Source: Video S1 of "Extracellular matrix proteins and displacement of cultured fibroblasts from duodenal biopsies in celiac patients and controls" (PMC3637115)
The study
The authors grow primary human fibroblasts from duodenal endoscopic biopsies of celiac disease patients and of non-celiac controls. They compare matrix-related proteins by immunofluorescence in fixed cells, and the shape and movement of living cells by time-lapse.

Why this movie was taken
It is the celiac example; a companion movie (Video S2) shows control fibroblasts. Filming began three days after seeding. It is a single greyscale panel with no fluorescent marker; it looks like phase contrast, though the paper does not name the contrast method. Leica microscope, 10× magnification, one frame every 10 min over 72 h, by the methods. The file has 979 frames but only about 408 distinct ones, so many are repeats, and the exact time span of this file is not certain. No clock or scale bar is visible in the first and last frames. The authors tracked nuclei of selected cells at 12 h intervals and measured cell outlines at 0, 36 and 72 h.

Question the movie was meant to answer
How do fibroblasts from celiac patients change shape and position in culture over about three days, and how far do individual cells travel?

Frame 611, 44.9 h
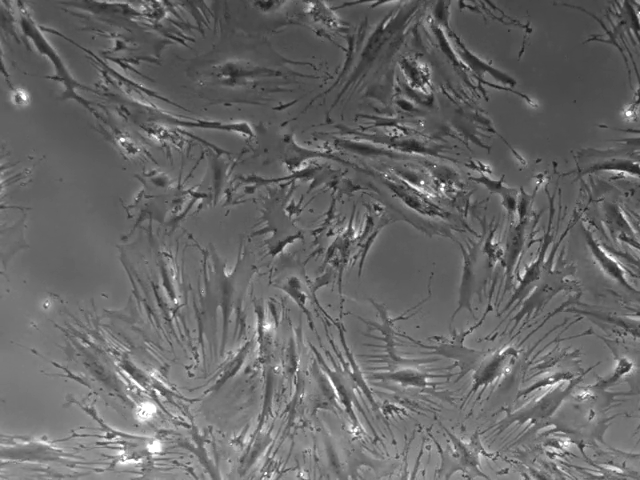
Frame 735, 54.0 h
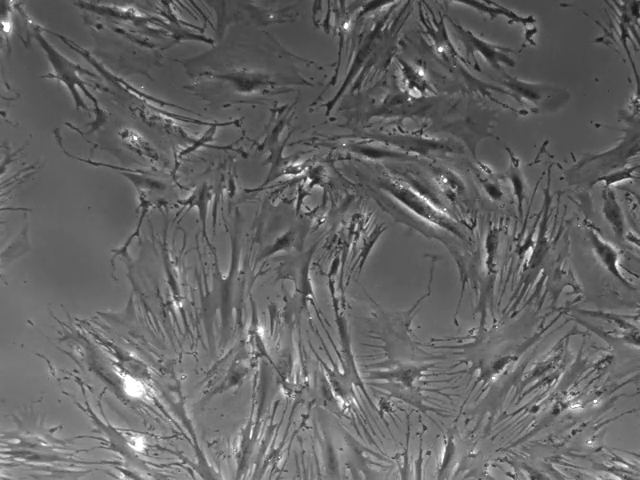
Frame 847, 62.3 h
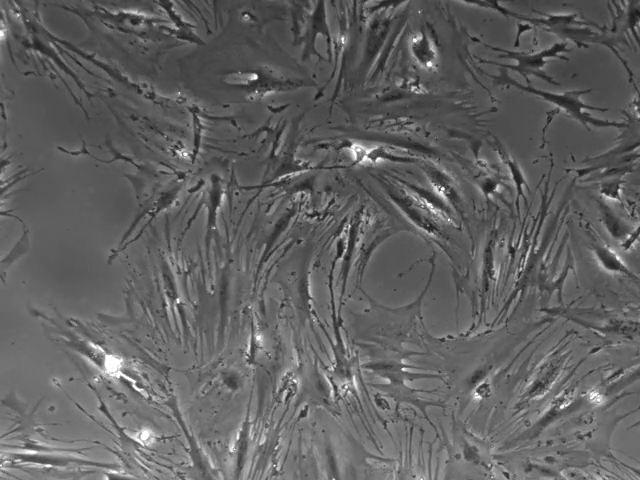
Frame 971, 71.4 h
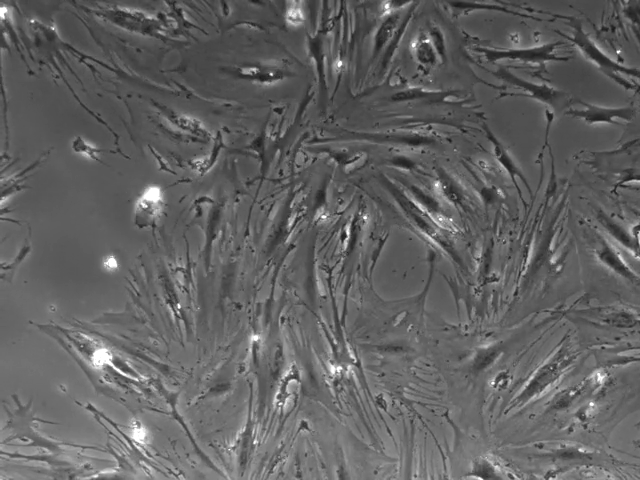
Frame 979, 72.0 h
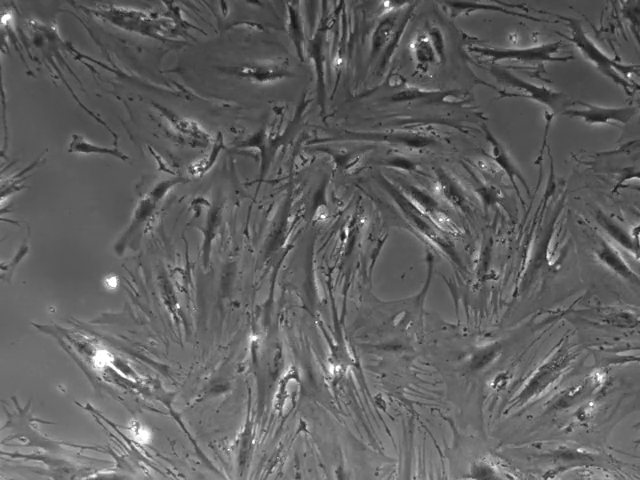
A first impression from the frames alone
Mitotic rounding may cut off an arm that survives as a self-contracting, re-extending fragment. Seen (earlier notes and last frames): as a cell beside the open area rounds, a strand linking it to a branched arm parts. The arm gathers into a small isolated body and re-extends by 72 h into a two-footed bar. Known: anucleate cell fragments can spread and contract without a nucleus. Inference: the body could be a cytoplast severed by mitotic contraction, giving daughters with less cytoplasm and leaving a living fragment. A small nucleated cell that was only touching the mother is the main alternative.

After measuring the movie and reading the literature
Dividing cell leaves a contracting, re-extending arm behind
In one dividing fibroblast, a long arm with no visible nucleus came apart from the rounding cell, bunched up and lengthened again within about 35 minutes, when the movie ended.

What cannot be tested comes first. The movie has no DNA or membrane label, and it ends about 35 minutes after the event. It therefore cannot prove that the piece lacks DNA, is sealed, moves by its own activity or survives. One test was not clean: a path-gap search found no long lasting gap, though its path detours through neighbouring structures. The full sequence was seen in 1 of 10 closely viewed divisions, 4 in this movie and 6 in the control.

What is seen is clear. A fibroblast beside the open area grows an arm as a stub at frames 645-657. It lengthens, branches and stays with that cell for about 23 hours. It holds no nucleus-sized body: its inscribed radius is about 2-4 pixels, and 3.6-4.1 in the final piece, against 5.4-6.3 for nuclear regions measured the same way. It was not a small neighbour leaning on the mother, although its full width approaches the smaller daughter's.

As the cell rounds at 963-969, the arm is drawn straight, its outer part balls up and the strand fades. From 971 the direct line to the mother is close to background. The piece is then 14 pixels long. By 975 it is long again, 62-69 pixels to the end, while two daughters spread nearby; its bright halo rises and falls. Part of this is joining: with left-behind residues masked, the final length is 38-45 pixels. Residue-free columns also fill, so lengthening remains.

The observation is confirmed; the interpretation is partly supported. Separation of the mother's own arm is likely. Whether it then crawled out actively or refilled an old fibre is open. Its end touches a neighbour's filament.

Other events limit the claim. An arm in another division balled up and respread while tethered, then rejoined; this one might have been recovered too. In the control, a severed tip did not visibly respread, and a tail cut off with no division seen lasted hours. Such pieces are thus not peculiar to celiac cells or mitosis.

The paper does not discuss it; Figure 4 shows only starting shapes and tracks. The nearest opened paper describes mitotic fibres severed under oncogenic Ras; living nucleus-free pieces are known elsewhere. What is left as new is one thick fibroblast arm that recoils and lengthens again after separating at mitosis. A histone and membrane reporter, followed for hours, would settle it.

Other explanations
1. Small separate nucleated cell touching the mother. FOR: the final piece is dark and bipolar, and its full width (8.2 px) is near the smaller daughter's minor axis (8.4 px). AGAINST: the arm sprouts from the mother at 645-657, and measured alike its radius is 3.6-4.1 px against 5.4-6.3 for nuclear regions. About 5%.
2. Hidden tether, or later rejoining. FOR: the 491-513 arm rejoined; the path-gap test is not clean. AGAINST: direct line profiles are near background from 971. Hidden tether about 10%; later rejoining is open.
3. Neighbour's material or fusion. FOR: the upper-left filament touches the arm at 873-931 and the bar at 975-979. AGAINST: the arm predates that contact and the dark mass sits at the far end. About 5% as the source; fusion not excluded.
4. Passive recoil, then refilling of a fibre and joining of residues. FOR: lengthening within one to two sampling steps along existing traces; masking residues cuts the final length from 62-69 to 38-45 px. AGAINST: residue-free columns also fill, and two feet form. About 40%.
5. Artefact, drift or splice. AGAINST: surroundings stay in place and only simple duplicates occur. Under 2%.

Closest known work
Nearest: PMC7614879 (opened, passages): Ras-V12 raises contractility and severs retraction fibres during mitotic rounding, and daughters cannot reoccupy the footprint. Same: attachments broken as a cell rounds. Differs: thin fibres in MCF10A epithelial cells; no contracting and re-extending fragment in the passages read. Left as new: one thick, branched arm of a primary human fibroblast that contracts and re-extends after separation at mitosis.
PMC7619237 (opened, passages): long protrusions resist mitotic rounding and daughters become unequal. Differs: the arm is inherited.
PMC10723291 (opened, passages): Rac-pathway-deficient C. elegans distal tip cells fragment during migration; the enucleate patch works for a time. Differs: mutation, migration.
PMC7842960 (opened, passages): failed rear detachment fragments endothelial cells; fragments show no sign of death. Differs: bacterial effector, interphase.
PMC12341899 (opened, passages): enucleated amoebae migrate; cites enucleated fibroblasts that polarise and migrate. Differs: artificial enucleation.
PMC7423972 (opened, passages): review of mitotic rounding and retraction fibres; no severed arm in the passages read.
Abstract only: PMC4552846, PMC11473597.

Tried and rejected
Backtrace for a nucleus or an earlier separate cell: none found.
Component segmentation merged or split the arm (9 px at 967); replaced by a fixed-window count, then a residue-masked one, which reduced the apparent re-extension.
Path-gap test: no clean lasting gap, path detours.
Bright-blob listing (43 main, 119 S2 tracks) includes much debris, so no severing rate is claimed.
S2 403-411: arm vanishes, no surviving piece identified. S2 859-869: tail bead mostly reclaimed. S2 triangle near (470,230): static, probably debris. A check gave no output and was rerun as a check.

